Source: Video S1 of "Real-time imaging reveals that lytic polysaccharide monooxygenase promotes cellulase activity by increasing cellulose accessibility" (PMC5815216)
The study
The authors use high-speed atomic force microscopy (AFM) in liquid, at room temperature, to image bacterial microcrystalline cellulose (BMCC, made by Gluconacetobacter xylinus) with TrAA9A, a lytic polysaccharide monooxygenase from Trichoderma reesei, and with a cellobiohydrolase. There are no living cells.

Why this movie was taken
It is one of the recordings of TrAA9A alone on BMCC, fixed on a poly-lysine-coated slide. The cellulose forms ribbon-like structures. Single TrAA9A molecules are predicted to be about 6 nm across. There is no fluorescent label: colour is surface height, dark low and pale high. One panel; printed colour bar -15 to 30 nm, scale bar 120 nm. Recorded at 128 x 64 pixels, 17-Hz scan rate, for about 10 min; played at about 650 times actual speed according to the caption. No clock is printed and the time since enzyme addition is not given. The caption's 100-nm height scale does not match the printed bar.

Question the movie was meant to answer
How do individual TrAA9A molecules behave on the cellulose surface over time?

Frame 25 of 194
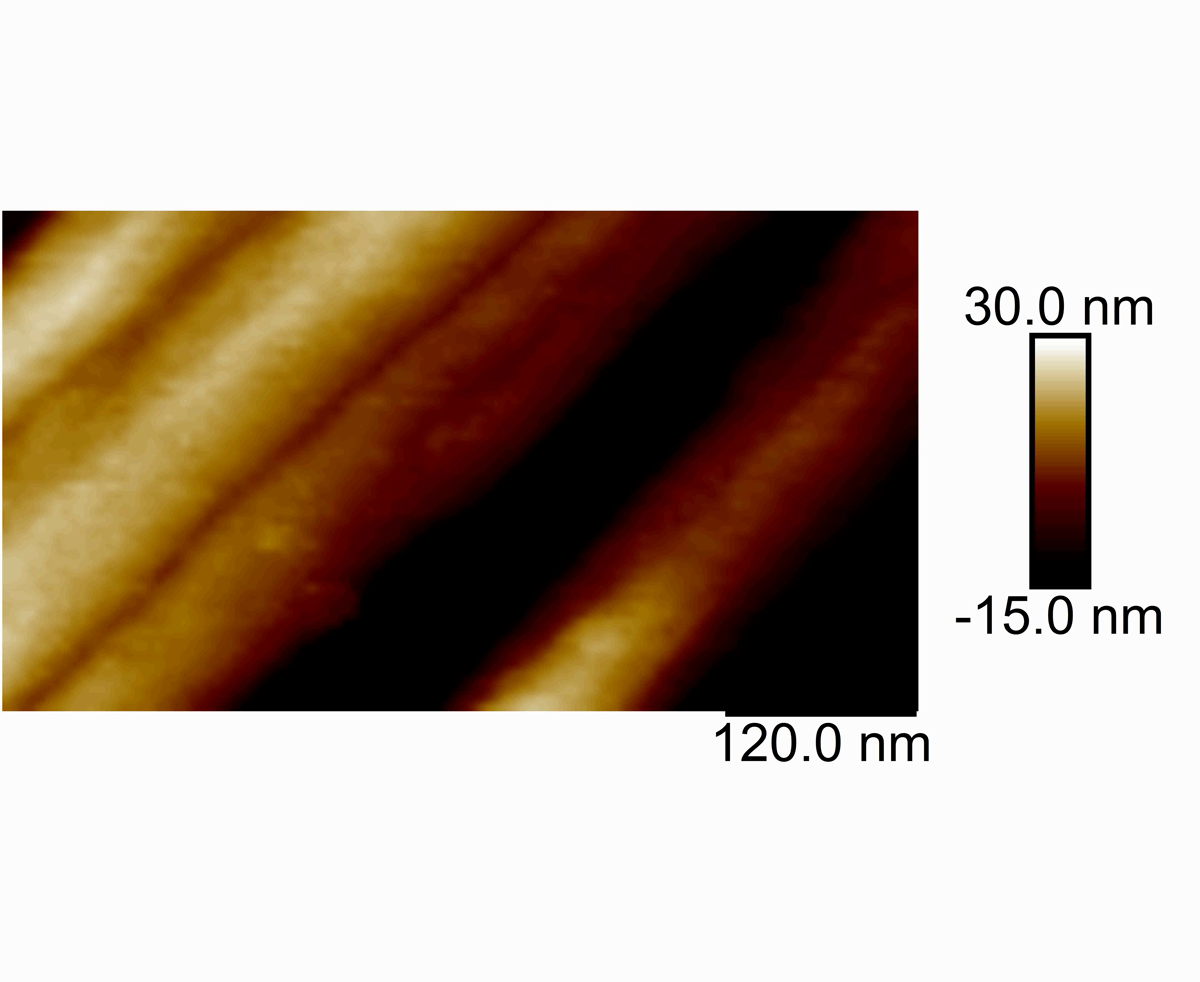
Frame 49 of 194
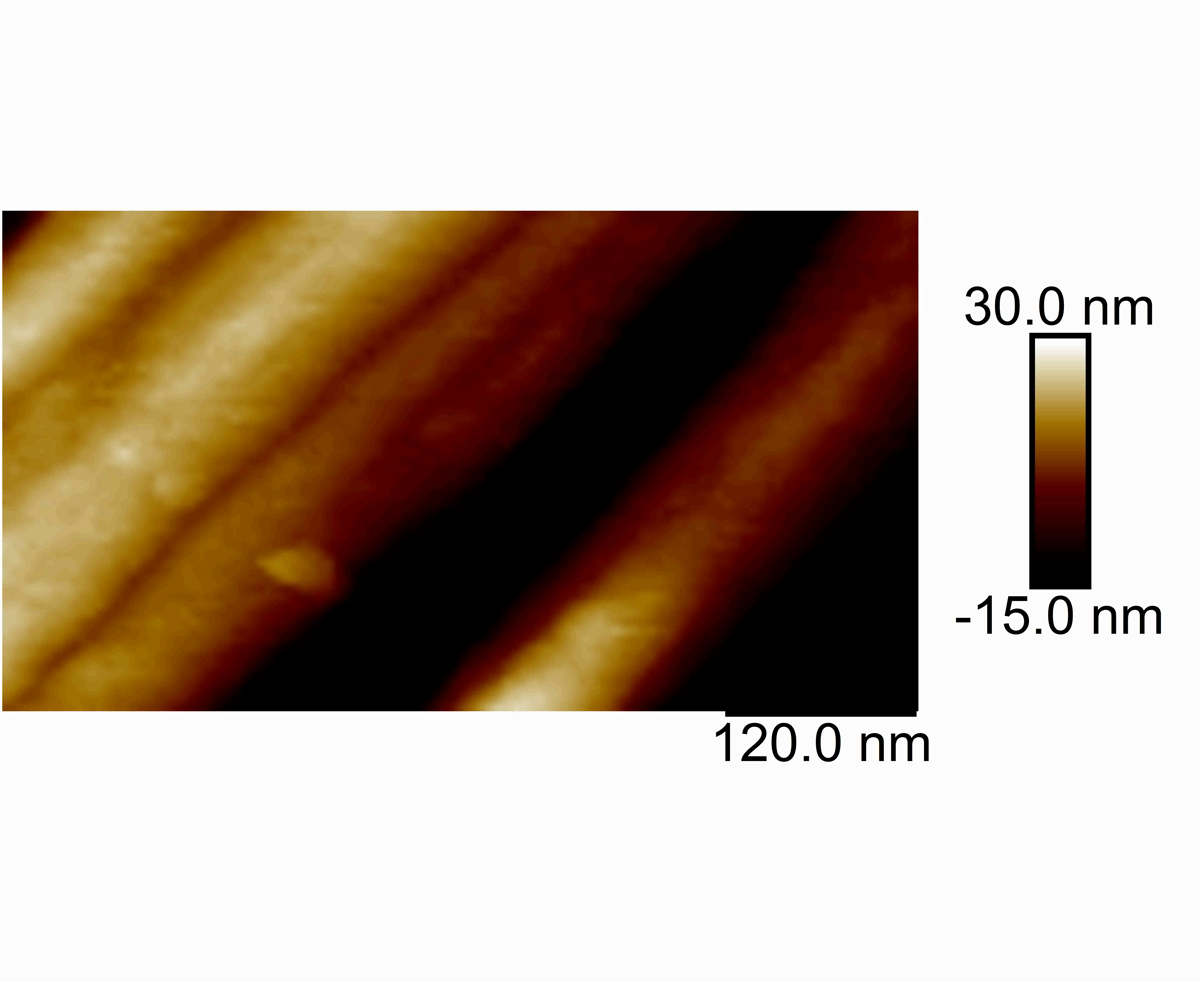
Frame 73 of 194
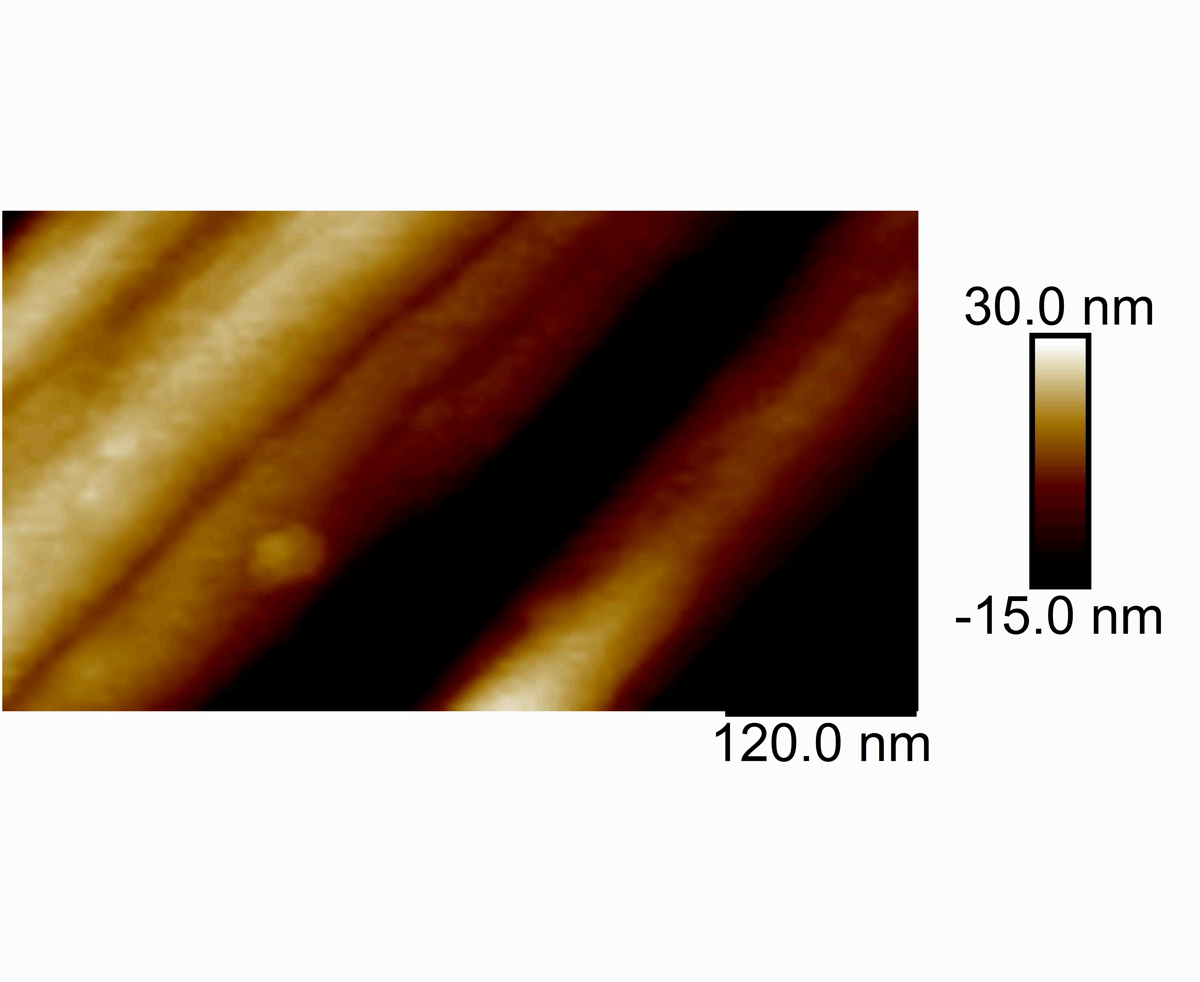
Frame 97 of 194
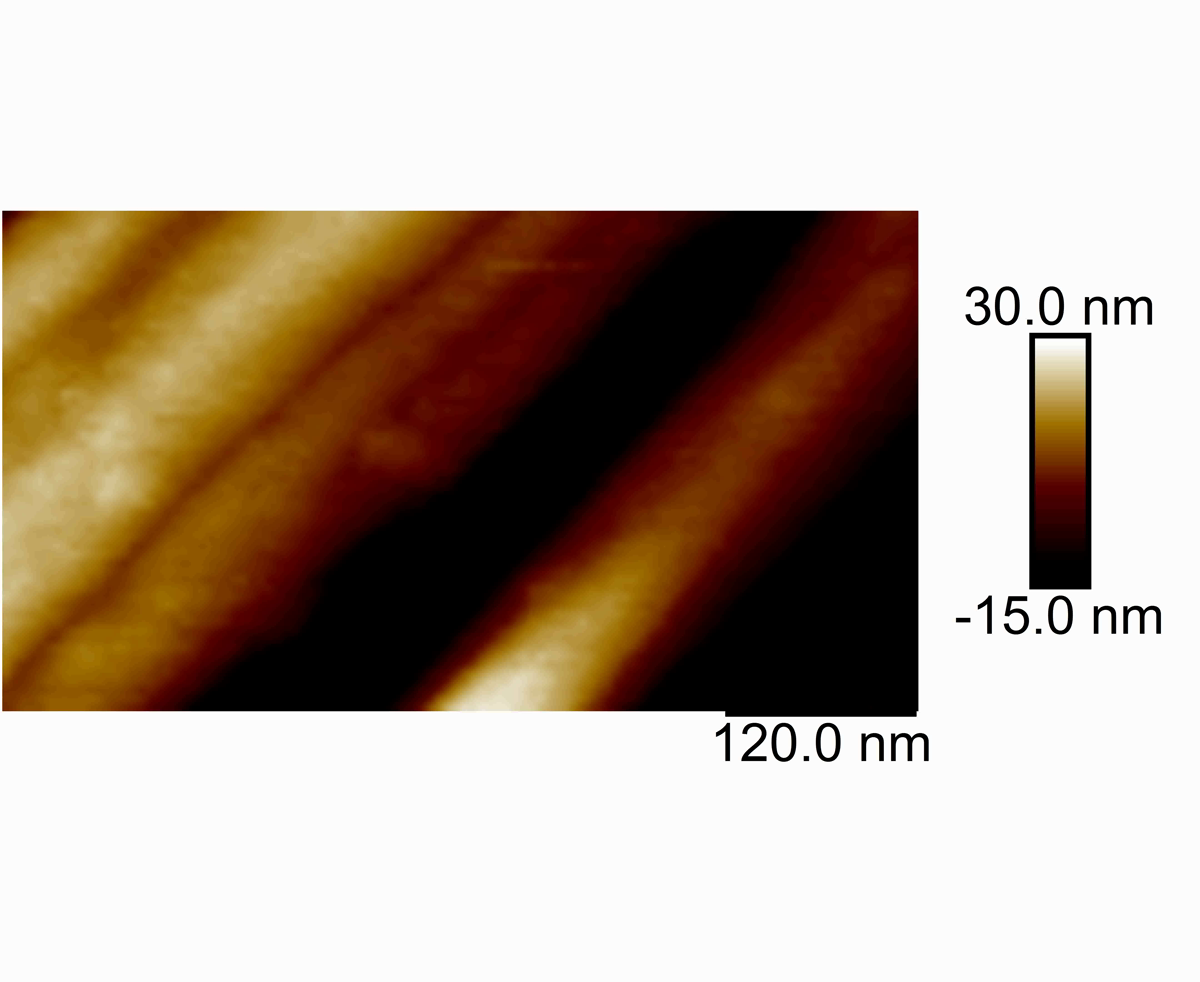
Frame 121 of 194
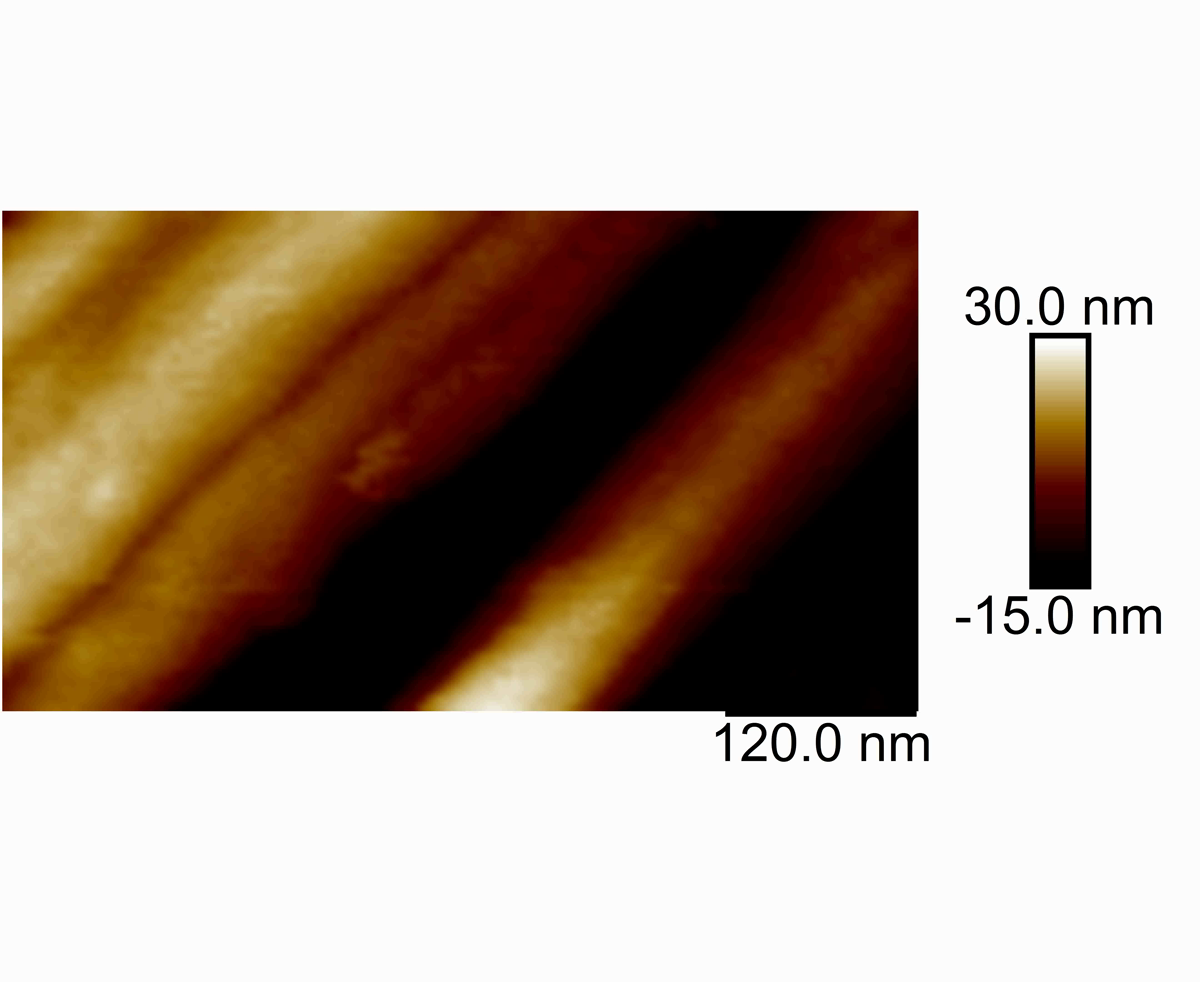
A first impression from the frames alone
A burst of linked changes along one bundle edge, possibly one microfibril strand loosening. Seen: within about 24 frames the large particle leaves, the edge protrusion returns, the long-stable flank patch appears as a pair of spots (77), two patches lie farther apart (83), one remains as the persistent flank bump (88 onward), and the protrusion then shifts along the edge. These sites were mostly stable or independent before. Inference: several independent binding events could coincide, but one edge strand that loosens, lifts and relays would connect them all. Fibrillation of this kind would be a structural effect of the enzyme that needs no visible cut. Tip force on a frayed edge is the main alternative.

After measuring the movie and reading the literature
Separate particle hops, not a loosening cellulose strand
In this one movie, several bumps along a cellulose bundle edge change within about a minute; the images fit separate enzyme-sized particles hopping and landing better than one cellulose strand peeling loose, but the cause could not be tested.

What cannot be tested comes first. There is no enzyme-free or inactive-enzyme movie, no trace/retrace pair and no force record, so the cause, enzyme or tip, is open. Everything below is one episode on one bundle.

Seen: the 194 frames are 97 scans stored twice, so the burst is 13 scans, roughly 50-80 s. After drift removal, five changes stand out. The large top particle L goes between 75 and 77. The side bulge P returns at 77. A flank spot F1 rises at 75-77 and fades by 85. A lasting flank patch F2 appears at 81. P slides about 41 nm along the edge at 91-99, against the drift.

The first reader's framing needs correcting. The busy period begins at 59-61. P had already vanished and returned at 13-25, L had appeared at 49, and faint flank spots existed from frame 1.

One loosening strand is not supported. No joining line is raised in any of 19 scans from 61 to 97. The test always finds a 2-nm-high strand, but a 1.5-nm one in only 62% and a 1-nm one in 25% of trials, so a low strand is not excluded. The lane between the sites keeps its height. Edge and flank activity are uncorrelated over the movie (p 0.43 and 0.53), though flank events are rare and this null is weak.

P and L do seem linked. In 13 of 13 scans where P is low (two episodes), a particle stands on top; with no top particle P is never low. One particle swapping between side and top would explain this, but it is inferred. Against it, P is still there in 14 of 27 scans with a top particle, including frame 83; at a stricter threshold only 9 of 13 low scans have one; box means do not correlate (-0.15, p = 0.36); and summed volume is not conserved. F1 and F2 look like separate binding or hopping. Streaks and half-imaged particles mean the tip may be helping.

Other movies: 0 of 3 opened shows a linked burst by eye. S5 has hopping flank spots. S3 may show edge lines separating, but over hours.

The paper's Fig. 2a follows this same particle across the ribbon, and its text reports stop-and-go movement; the later flank events are not plotted. Splitting takes 4-24 h. Figure S2 would not display. Eibinger and colleagues (PMC5638905) saw LPMO land and leave, mostly on side walls, without moving, and fibrils loosen only late. What remains new is a small detail of known particle movement.

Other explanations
1. A strand loosens and relays changes (about 10%). For: five changes at one edge within about 13 scans; P slides sideways; S3 may show edge lines separating over hours. Against: no raised joining line in 61-97 (0 of 19 scans above the 95% limit of 1.20 nm; maximum 0.84). The test detects an injected 10-nm-wide strand in 100% of trials at 2 nm, 62% at 1.5 nm, 25% at 1 nm and 16% at 0.5 nm, so a low strand is not excluded.
2. Tip force moving adsorbed material as main driver (about 18%). For: streaks at 69, 79, 83, 87-89, and half-imaged particles at 75 and 83. Against: P and F2 keep their place for many scans. Cannot be tested here.
3. L moves to the flank and becomes F2 (about 5%). For: L last at 75, F2 first at 81. Against: two scans (77, 79) show neither at those sites, and P returns at once beside L.
4. Pure drift or display artefact (about 2%): sites move relative to one another.

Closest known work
Nearest, opened: PMC5815216 (source). Same: this particle moving across the ribbon in this movie. Differs: later flank events not shown; splitting takes hours.
PMC5638905 (opened at passages). Same: LPMO lands on and leaves cellulose, about 1 min residence, mostly side walls; loosened fibrils can be moved by the tip. Differs: at least 400 bound molecules, none moved; fibrillation late, in 10-20% of 150 crystals.
PMC4276861 (opened at passages): fibril thinning and cutting over 12 h; differs in time scale.
Abstracts only: PMC5223172 (fibrillation after LPMO treatment), PMC12699106 (single-molecule LPMO binding), PMC4828794 (cellulase peeling microfibrils).
Left as new: only the detail of top-particle presence whenever the side bulge is missing (13 of 13 scans, 2 episodes), a detail of movement across a ribbon already reported.

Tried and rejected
Whole-image registration: along-bundle drift poorly fixed, replaced by texture lanes. First height map put black at +30 nm, redone. Sustained-change windows: 61-83 scores 2614 and 73-95 scores 1960, against 38-560 in most later windows, but early windows reach 1063 (7-29) and all overlap; not a test of linkage. Cross-movie version discarded: S2 height conversion failed (2-11 nm range), S5 spikes are frame jumps, and in the main movie it shows no clustering (autocorrelation -0.03 and 0.01 at lags 3 and 6, 0.32 at lag 9). P+L volume conservation failed. Fixed-box P against L gave no significant correlation; the edge-tracking version was run after that and its 7 nm cut was chosen after seeing the data.

